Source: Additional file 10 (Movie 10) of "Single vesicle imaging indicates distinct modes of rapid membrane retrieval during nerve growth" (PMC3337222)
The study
The authors grow Xenopus laevis embryonic spinal neurons in culture, briefly label the surface of single growth cones (the motile tips of extending axons) with a membrane dye, and use fast confocal imaging to follow where and when membrane is taken up.

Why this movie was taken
It belongs to a test of whether actin filaments matter for uptake where parts of a growth cone touch each other. The neuron was treated with cytochalasin D (30 nM, added 30 min beforehand), a drug that blocks actin filament elongation. Greyscale shows FM 5-95, a lipophilic dye that is bright in membrane; it washes off the surface quickly but stays trapped in internalised vesicles. A short pulse comes from a micropipette 100 µm in front of the leading edge (top arrow, first frame; the pulse is in the next frame). One live confocal view, 1 frame per second, clock in minutes:seconds from -00:01 to 00:44. Scale bar 5 µm. A yellow arrow added by the authors marks a region of interest.

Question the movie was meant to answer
In a cytochalasin D-treated growth cone, what happens to the labelled membrane after the pulse, and do vesicles form where its processes touch one another?

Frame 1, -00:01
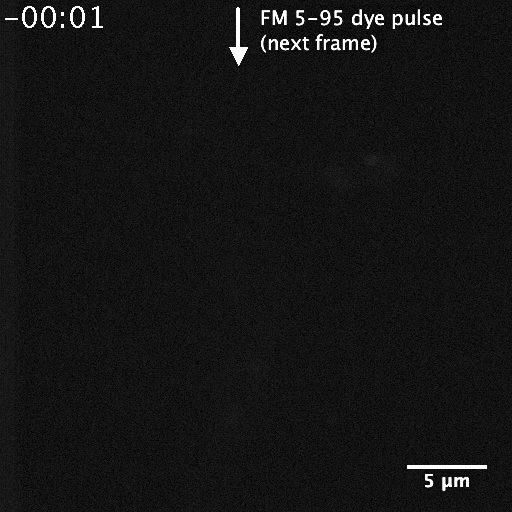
A spinal neuron's growth cone steers the axon with a flat, mobile margin of filopodia and thin veils, behind which lies a thicker central region packed with organelles and microtubules. Normally, actin filaments growing at the leading edge push these processes out while the network flows rearward. Exocytosis adds membrane, and endocytosis retrieves any excess and recycles receptors and adhesion molecules. Here cytochalasin D has had 30 minutes to cap the growing (barbed) ends of actin filaments, which should weaken protrusion without necessarily removing existing processes; in other growth cones a much higher dose blocked growth at barbed ends yet left total filament levels unchanged (PMC3281045). The experiment asks whether membrane can still be taken up, particularly where processes touch, when actin cannot elongate. FM 5-95 inserts into the outer leaflet and does not readily cross the bilayer, so after washout persistent bright spots should mark membrane that has been internalised, though dye held in a tight cleft between processes could briefly look similar.

The growth cone is not yet labelled: its outline cannot be made out, and even strong brightening yields only a few faint, diffuse patches. They could be autofluorescent organelles, debris on the substrate or dye left from earlier exposure; with no outline, they cannot be assigned to the neuron. They set the baseline against which new uptake must be judged. The cone's shape and its contacts cannot be assessed until the pulse arrives.

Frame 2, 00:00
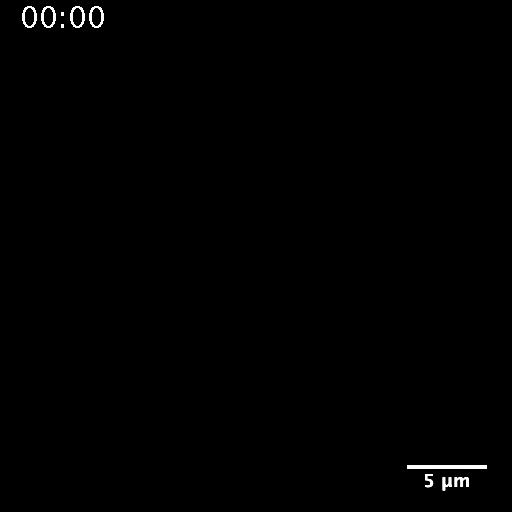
The pulse of FM 5-95 is being released in front of the growth cone, but this second holds no record of how the neuron responds. Both the faint baseline patches and the background noise are gone, so the image was probably blanked or the detector shut off during the pulse. The blackness therefore cannot mean that the membrane failed to label or that the earlier patches lost their signal, and it cannot show whether dye has reached the cone.

From other work with FM dyes, molecules that reach the cell should partition into the exposed outer leaflet within about a second or less, a physical step that needs neither actin nor endocytosis. Cytochalasin D should therefore not prevent the initial labelling, although tight clefts between touching processes might fill and clear more slowly than open surface.

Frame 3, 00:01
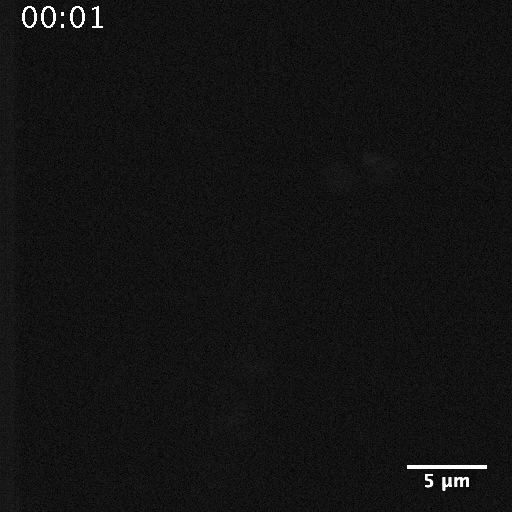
The growth cone's membrane is still essentially unlabelled one second after the pulse: no cone outline, filopodia or contacts stand out from the background. Only a pair of faint patches and a weaker, diffuse signal are visible. They match the faint baseline signal, so they are autofluorescent or already carried dye, and are not new vesicles, since uptake of FM 5-95 should follow labelling of the surface around it.

The delay probably reflects transport outside the cell. Dye ejected 100 µm away must be carried by the puff and then diffuse to the cone before it can insert into the outer leaflet. In three of this study's other movies, with no drug mentioned, the cone is outlined by 00:01, so delivery was slower here; cytochalasin D has no obvious reason to cause that. The dark surface says nothing yet about endocytosis, and with no labelled surface, dye uptake cannot have been missed in the blank second.

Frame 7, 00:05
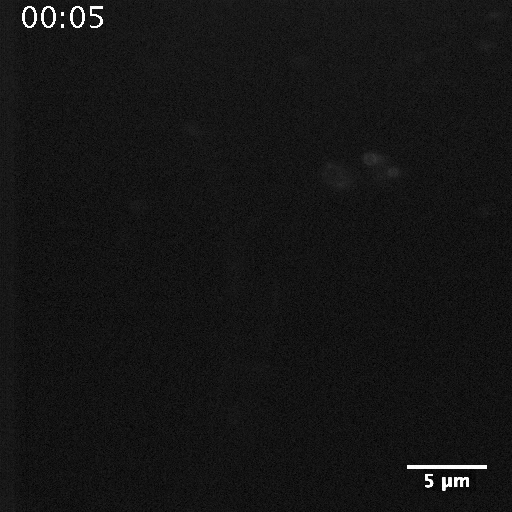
The dye has only now reached the growth cone, about five seconds after the pulse. The neuron's surroundings stay at baseline through 00:04. Then within one second a haze of dye appears, strongest on the pipette side and fading back toward the axon, as expected if the dye arrives at the leading edge first. The cone's membrane is only starting to label: faint strands running rearward are probably its edges or processes, still too dim to reveal contacts.

The paired bodies, each 1–2 µm across, brighten abruptly, one with a patchy rim and interior, while small spots light up nearby. They were faintly visible before the pulse and lie to one side of the strands, so they must expose membrane or other lipid-rich material to the medium; they are probably surface blebs or membrane fragments on the substrate. Labelling this fast, in step with the dye's arrival, is insertion rather than endocytosis, so none of these spots yet counts as a vesicle.

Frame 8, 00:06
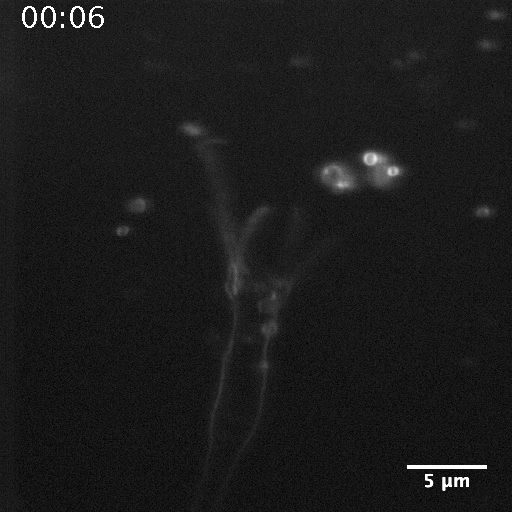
The neuron's surface membrane is now taking up enough FM 5-95 to reveal its shape, within a second of showing only faint strands. Those strands resolve into two thin lines about 2 µm apart that fade rearward. They are probably the side membranes of one axon cut in optical section around unlabelled cytoplasm, although two slender neurites would look similar. Ahead, a long process and a short curved one diverge from one side, with fainter processes on the other. These processes persist under cytochalasin D, but without a pre-drug view their sparse form cannot be blamed on the drug.

Where the left-hand processes converge, closely paired membrane lines mark a likely contact or fold. On the other side, a ring nearly 1 µm across is probably a bleb or fold still open to the medium, since it labelled along with the surface. Neither yet shows endocytosis; that requires signal surviving washout. The brighter bodies in front now show hollow rims and no visible link to the cone, favouring detached membrane fragments.

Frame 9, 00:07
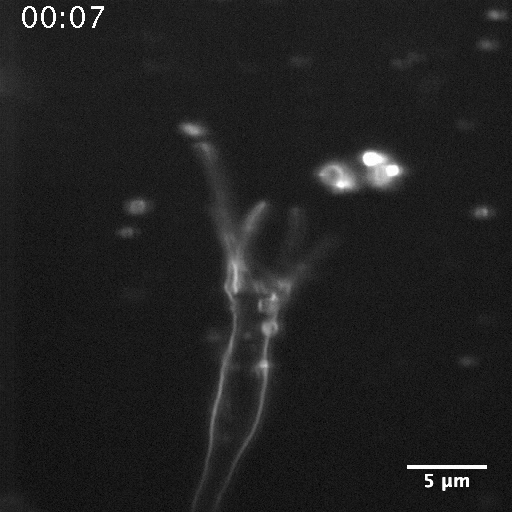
The neuron's surface membrane is still loading with FM 5-95, and the label now extends well back along the axon. The whole outline brightened within this second, and the two thin lines run rearward to the edge of the view, bending together around dark cytoplasm. That favours the two sides of one axon over separate neurites. Dye that had entered the cell would be expected to light the interior, so the label still looks confined to the surface.

Where the left-hand processes converge, a straight seam about 2 µm long is among the cone's brightest features. Two membranes pressed together would roughly double the signal there, so its brightness suggests contact, not uptake. The ring and nearby spots on the other side brightened in place along with the surface, so they are not yet evidence of vesicles. The short process's tip shifted by roughly half a micrometre and looks straighter, probably free swaying or a push from the puff rather than actin-driven growth.

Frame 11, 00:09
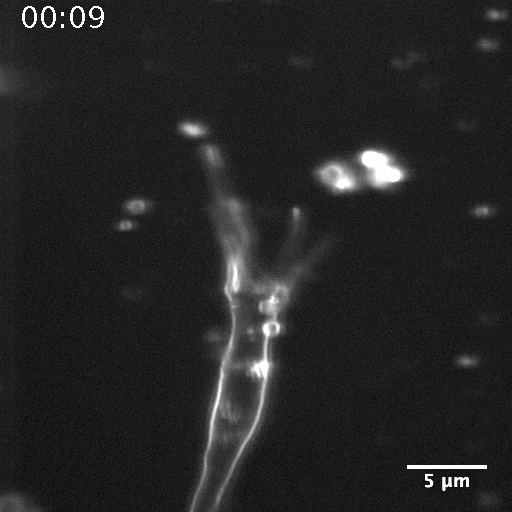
The growth cone's two left-hand processes come together in the last second of this interval. The short one, still separate at 00:08, swings about 1.5–2 µm sideways and now lies along the long one as a single broad bundle, while the long one's tip leans slightly toward it. Such a fast sweep is probably passive bending or adhesion between the shafts, not filament assembly, which cytochalasin D should hinder. Both processes are hazy and partly out of focus, so they may merely overlap. If they do touch, uptake at a new contact can now be tested.

The neuron's surface is still loading dye, since the axon's side membranes keep brightening. On the right side, a spot behind the ring has become a ridged patch reaching nearly 1 µm inward, and faint streaks appear between the side membranes. These are probably surface folds or deep infoldings filling with dye, though early endocytosis is possible. The ring sharpens in place. Without washout, none is a proven vesicle.

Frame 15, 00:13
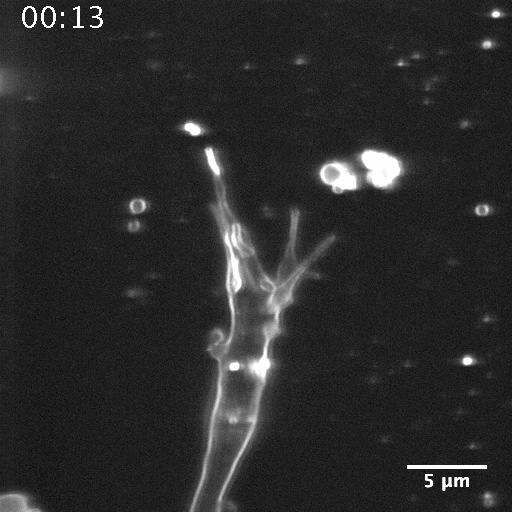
The growth cone's front is revealed as narrow, branching processes joined by a concave, V-shaped membrane edge, with no broad veil. That would suit weak actin-driven protrusion, though without a pre-drug view it cannot be attributed to cytochalasin D. Because cone and substrate fragments blur together at 00:11, then sharpen together, most of this change is focus moving toward the substrate, not growth.

On the left, the broad bundle resolves into several membranes running side by side, with a small loop and a bright, elongated seam. The short process still lies along the long one, supporting close contact there. A second loop, nearly 1 µm across, sits where the V-shaped edge meets the base of the right-hand processes. The right-hand ring gives way to a diffuse patch, probably a bleb cut at another level rather than a vesicle pinching off; a curled bleb on the opposite flank sharpens likewise.

Inside the axon, a compact spot of about 0.7 µm appears at 00:12 and persists at 00:13. Its arrival coincides with the focus change, so it may have been labelled already and only now come into view. It is a candidate vesicle or vacuole, but a surface fold is possible while the plasma membrane remains labelled.

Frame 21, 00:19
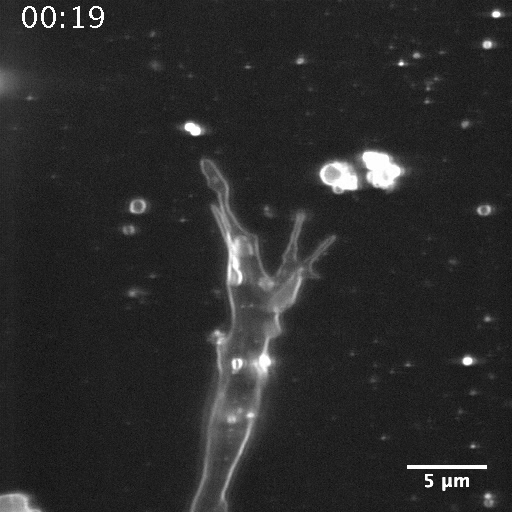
The growth cone's surroundings start to clear of dye: haze in the medium peaks at about 00:17 and is falling by 00:19. The plasma membrane has barely followed. The axon's right-hand side membrane has lost only about 15% since 00:14; the left one dims more, but it also blurs, so focus explains part of that. Spots cannot yet be told from surface label by retention.

The long left process remodels quickly. Its tip, a bright narrow rod through 00:15, broadens and dims within a second and by 00:17 is a hollow, paddle-like outline about 1 µm wide and slightly shorter. Membranes packed close together there probably separated as the tip flattened or swelled, which needs no actin assembly. That loss of brightness therefore need not mean dye was internalised.

At the left-hand contact, the seam stays bright as the loop beside it collapses at 00:15 into a diffuse patch. The loop at the V-shaped edge closes over the same two seconds into a compact, knotted patch about 1 µm across. A loop closing where processes meet is how uptake at a contact could look, but a collapsing fold would look the same.

The spot inside the axon now shows a hollow rim and stays in place. It could be a large vesicle or vacuole, or an infolding still open to the medium. Fainter puncta nearby are further candidates, but none has yet outlasted the surface label.

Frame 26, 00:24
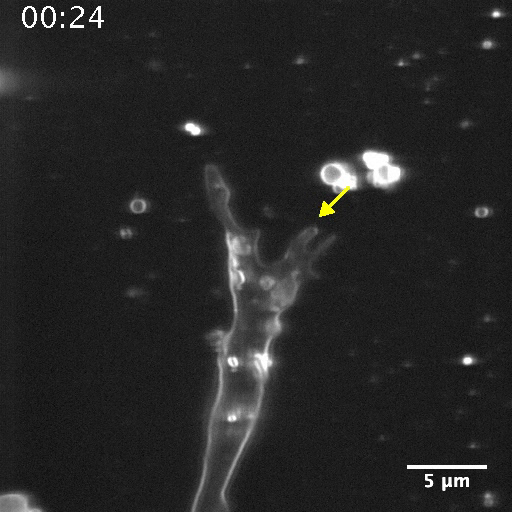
The growth cone's two right-hand processes, marked by the authors' arrow, draw together while a thin veil rises between them. The veil joins their bases by 00:20, and its edge climbs about 0.5 µm by 00:24. The process nearer the cleft holds its position as a narrow, double-edged rod through 00:22. Its tip begins to hook over at 00:23, then within a second swings about 1 µm toward its neighbour as the shaft broadens into a flat paddle. As in the earlier tip changes, this speed suggests bending or loss of tension rather than actin assembly. A dark slit still separates their outer parts, so uptake at this contact cannot yet be judged.

On the left, the short process disappears as a separate prong between 00:21 and 00:22, while the long one becomes broader and hazier. They may have merged, or the short one may have withdrawn or left focus. A small bright spot then stands out in the long process's paddle, a candidate site of gathering membrane.

Where the V-shaped edge formed a loop, the patch now resolves into a ring nearly 1 µm wide, lying behind an edge that has rounded and moved forward by about 0.6 µm. Since 00:19 the ring has lost only about 5% of its brightness while the veil beside it lost about a quarter, which favours trapped membrane, though a connected fold remains possible. The left seam and the axon's hollow spot stay bright, but they are near the camera's ceiling, so their retention cannot yet be compared.

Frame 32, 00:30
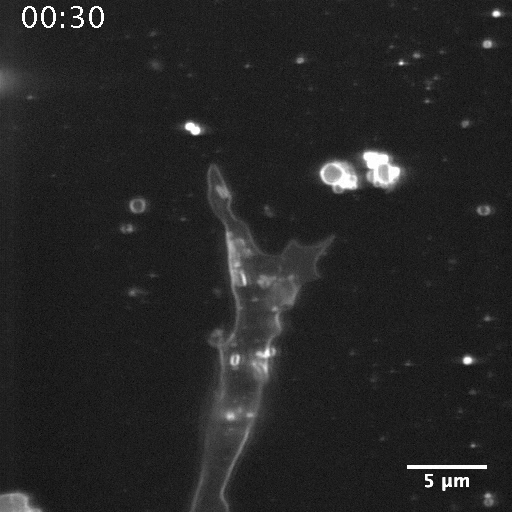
The growth cone's two right-hand processes become one thin, continuous sheet between 00:24 and 00:25. The slit closes as the inner process's tip drops back about 1 µm, leaving scalloped edges slung between the remaining points. Because a veil already joined their bases, the inner process could flatten into it without any fusion of separate membranes; release of tension would suit this speed better than ordinary actin-driven advance. Through 00:30 the sheet stays dim, with no bright puncta along the former gap. In an untreated cone from this study, by contrast, two filopodia joined and bright bodies appeared at their base within about two seconds and stayed. Failure here is what a need for actin elongation predicts, but single contacts cannot establish it.

Beside it, the small point on the cleft's left wall smooths away by 00:30 and the cleft floor advances about 0.6 µm, at roughly 0.1 µm/s. Slow veil protrusion by residual actin assembly or slackening edge tension would fit.

The ring behind the cleft breaks into an irregular cluster of smaller bodies, so it is less likely to be one large vesicle. Yet the cluster keeps about 90% of its signal while the sheet loses nearly a quarter, supporting trapped membrane. The axon's hollow spot persists as an oval but is fading. In the long process, the small spot grows by 00:28 into an elongated patch nearly 1 µm long and about a third brighter while nearby membrane fades. Membrane is gathering there, as a forming compartment or a deepening fold.

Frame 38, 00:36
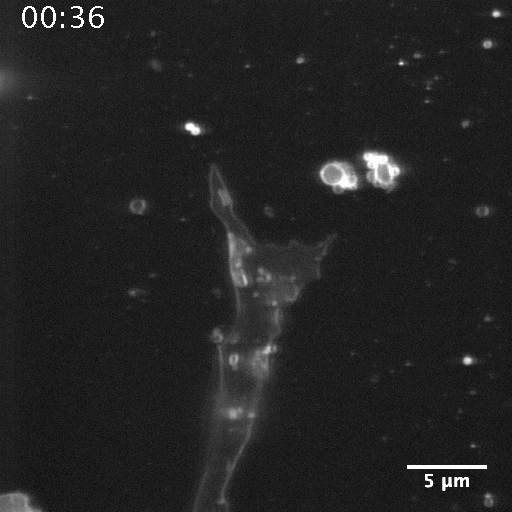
The growth cone keeps filling its remaining cleft: the concave edge between the long left process and the right-hand sheet advances about 0.6 µm over six seconds, becoming a nearly straight, slightly scalloped margin. The neighbouring points barely move. This steady advance, still about 0.1 µm/s, fits slow veil protrusion between anchored points, so some actin assembly may persist at 30 nM cytochalasin D; slackening edge tension or spreading could also contribute.

The surface label keeps fading, by about a third along the axon's right-hand side membrane and in the sheet. Loose fragments on the substrate lose about a quarter, so bleaching or slow dye loss contributes, and a body must outlast them to suggest internalisation. The cluster behind the cleft does so, keeping about 90% of its signal as it resolves into small ring-like bodies; the left seam keeps about 80%. The axon's hollow spot instead fades in step with the surface, so it is no longer good evidence of trapped membrane and may be a compartment or infolding still exchanging dye.

The patch in the long process starts to move rearward, by about 0.4 µm. At the right-hand sheet's notched outer edge, a faint punctum persists from 00:33. It could be a vesicle or a kink in the edge, but no bright burst of vesicles follows the earlier merger.

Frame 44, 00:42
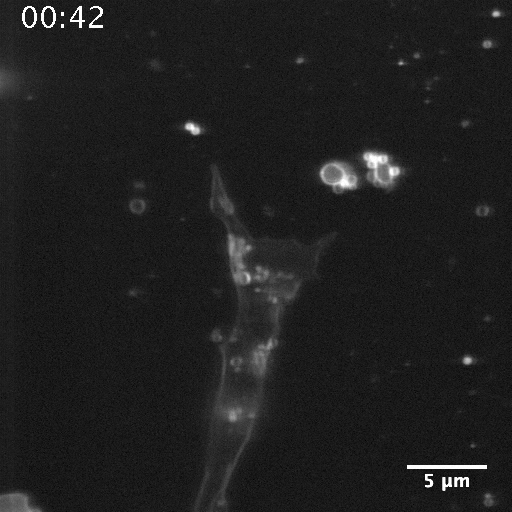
The growth cone now holds distinct dye-bearing bodies while its surface label fades, making membrane uptake under 30 nM cytochalasin D more likely. The cluster of small rings behind the cleft is the clearest case: it keeps nearly all its signal over these six seconds, while the sheet loses about 40% and loose fragments roughly a fifth to a third. At the base of the left contact, an elongated body rounds between 00:36 and 00:39 into a ring nearly 1 µm wide and keeps that shape. Rounding would suit a sealed, macropinosome-like compartment relaxing, though it loses about a quarter of its signal and a bleb or connected fold remains possible. A row of puncta beside the cluster also stands out as the surrounding membrane dims; fading alone could make older structures clearer, so they need not be new.

The axon's hollow spot again dims about as much as the sheet, and its outline starts to break up at 00:41 to 00:42, so it is not a stable sealed sphere.

In the long process, the elongated patch moves steadily rearward by about 0.4 µm while the tip stays put, consistent with retrograde carriage of internalised membrane or a fold. The front edge smooths and advances roughly another 0.3 µm, stopping by about 00:40.

The faint punctum on the sheet's outer edge no longer stands out, weakening its reading as a vesicle. The right-hand merger thus still shows no clear local uptake.

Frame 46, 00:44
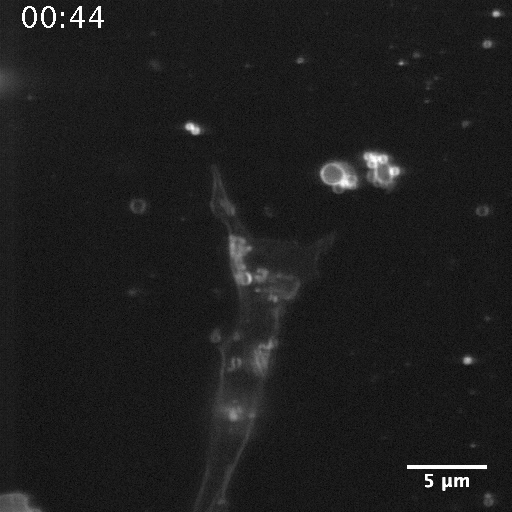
The growth cone ends the movie with its dye held mostly in compact membrane bodies rather than at its edges. The front margin and right-hand sheet lose definition within two seconds, while the left seam, the cluster behind the cleft and the ring at the left contact's base stay bright. This is too sudden for washout alone, and a slight focus shift away from the thin sheet probably contributes, so it does not show retraction.

Inside the axon, the dim hollow spot keeps changing shape: it is a group of about three small lobes at 00:43 and two curved strands with a hooked tail at 00:44. A tubule, joined bodies or a turning compartment would fit. Behind the cleft, the small rings join visually into a hooked body that has lost little of its dye.

Retention in that cluster, and more modestly at the left contact, suggests that some uptake continues under 30 nM cytochalasin D, though trapped folds remain possible. The right-hand merger still yields no clear local vesicle. An untreated filopodial contact in this study did, which fits a role for actin, but one contact of each kind cannot show that the drug made the difference.

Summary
A growth cone balances membrane added at its tip against membrane retrieved by endocytosis, while actin drives and shapes its margin. Here actin elongation was inhibited by cytochalasin D, and FM 5-95 followed the surface membrane. Dye arrived about 5 s after the pulse and by 00:06–00:07 outlined the axon and cone, with its interior dark. By 00:13 the cone showed narrow processes, a bright left-hand seam and internal or folded bodies. Dye in the medium peaked at about 00:17, and the surface label then faded, slowly at first and steadily from about 00:24, by washout with some bleaching. Meanwhile the margin kept remodelling: a loop at the cleft floor closed into a compact knot by 00:16, the long process's tip opened into a paddle, a veil rose between the two right-hand processes from 00:20 until they became one sheet between 00:24 and 00:25, and the cleft floor advanced at about 0.1 µm/s until about 00:40. A patch gathered in the long process from about 00:22 and later moved rearward. By 00:44 the remaining label was concentrated at the left contact, behind the cleft, in the long process and in the axon. Some of these bodies are probably internalised membrane; others may be folds. Focus changes complicate brightness and shape.

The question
The movie answers this partly. From 00:24 to 00:44 the thin sheet and the axon's side membrane lost about 70% of their label and loose fragments about half or more, but the cluster behind the cleft lost only about a fifth. That cluster grew from the loop that closed where processes meet at the cleft floor, so some uptake there probably continues under 30 nM cytochalasin D. At the arrowed right-hand contact, the processes approach by 00:24 and form one sheet by 00:25, but no bright vesicle forms along the former gap. A faint punctum from 00:33 does not persist. In an untreated cone of the same study, two filopodia joined and bright bodies appeared at their base within about two seconds and stayed. The absence here fits a need for actin at such contacts, but one contact of each kind is not proof. The left contact retains about half its dye and forms a ring at its base between 00:36 and 00:39, a plausible vesicle but not proven sealed.

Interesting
1. The arrowed contact makes a sheet but no visible vesicles, while the cluster and the long process's patch gather membrane elsewhere. In other cells most macropinosomes form where neighbouring ruffles collide (PMC8355319), and cytochalasin D at 4 µM, over a hundred times this dose, hindered bulk endocytosis in amphibian nerve terminals (PMC3358275). Contact uptake may need more actin growth than slower infolding does. I am moderately confident of the contrast, not of its cause. Scoring many contacts across cytochalasin doses, with F-actin and membrane imaged together, would test it.

2. The axon's hollow spot labels early, then fades as fast as the surface and breaks into lobes by 00:42. Similar ring-like bodies in the cone's centre label within seconds in untreated cells of this study, where the authors mark vacuoles and tubules. It may be a vacuole that exchanges membrane with the surface, an infolding, or a compartment bleaching. A membrane-impermeant quencher, a fluid-phase tracer or correlative electron microscopy would test closure.

3. Detached, ring-like fragments label from outside and keep about a quarter to half of their dye to 00:44. Dye can evidently persist without neuronal endocytosis, so a body must outlast the fragments, not just the thin margin, to suggest uptake. I am fairly confident of the retention, not of the fragments' origin. Lineage-specific membrane labels and washout measurements on cell-free fragments would test both.

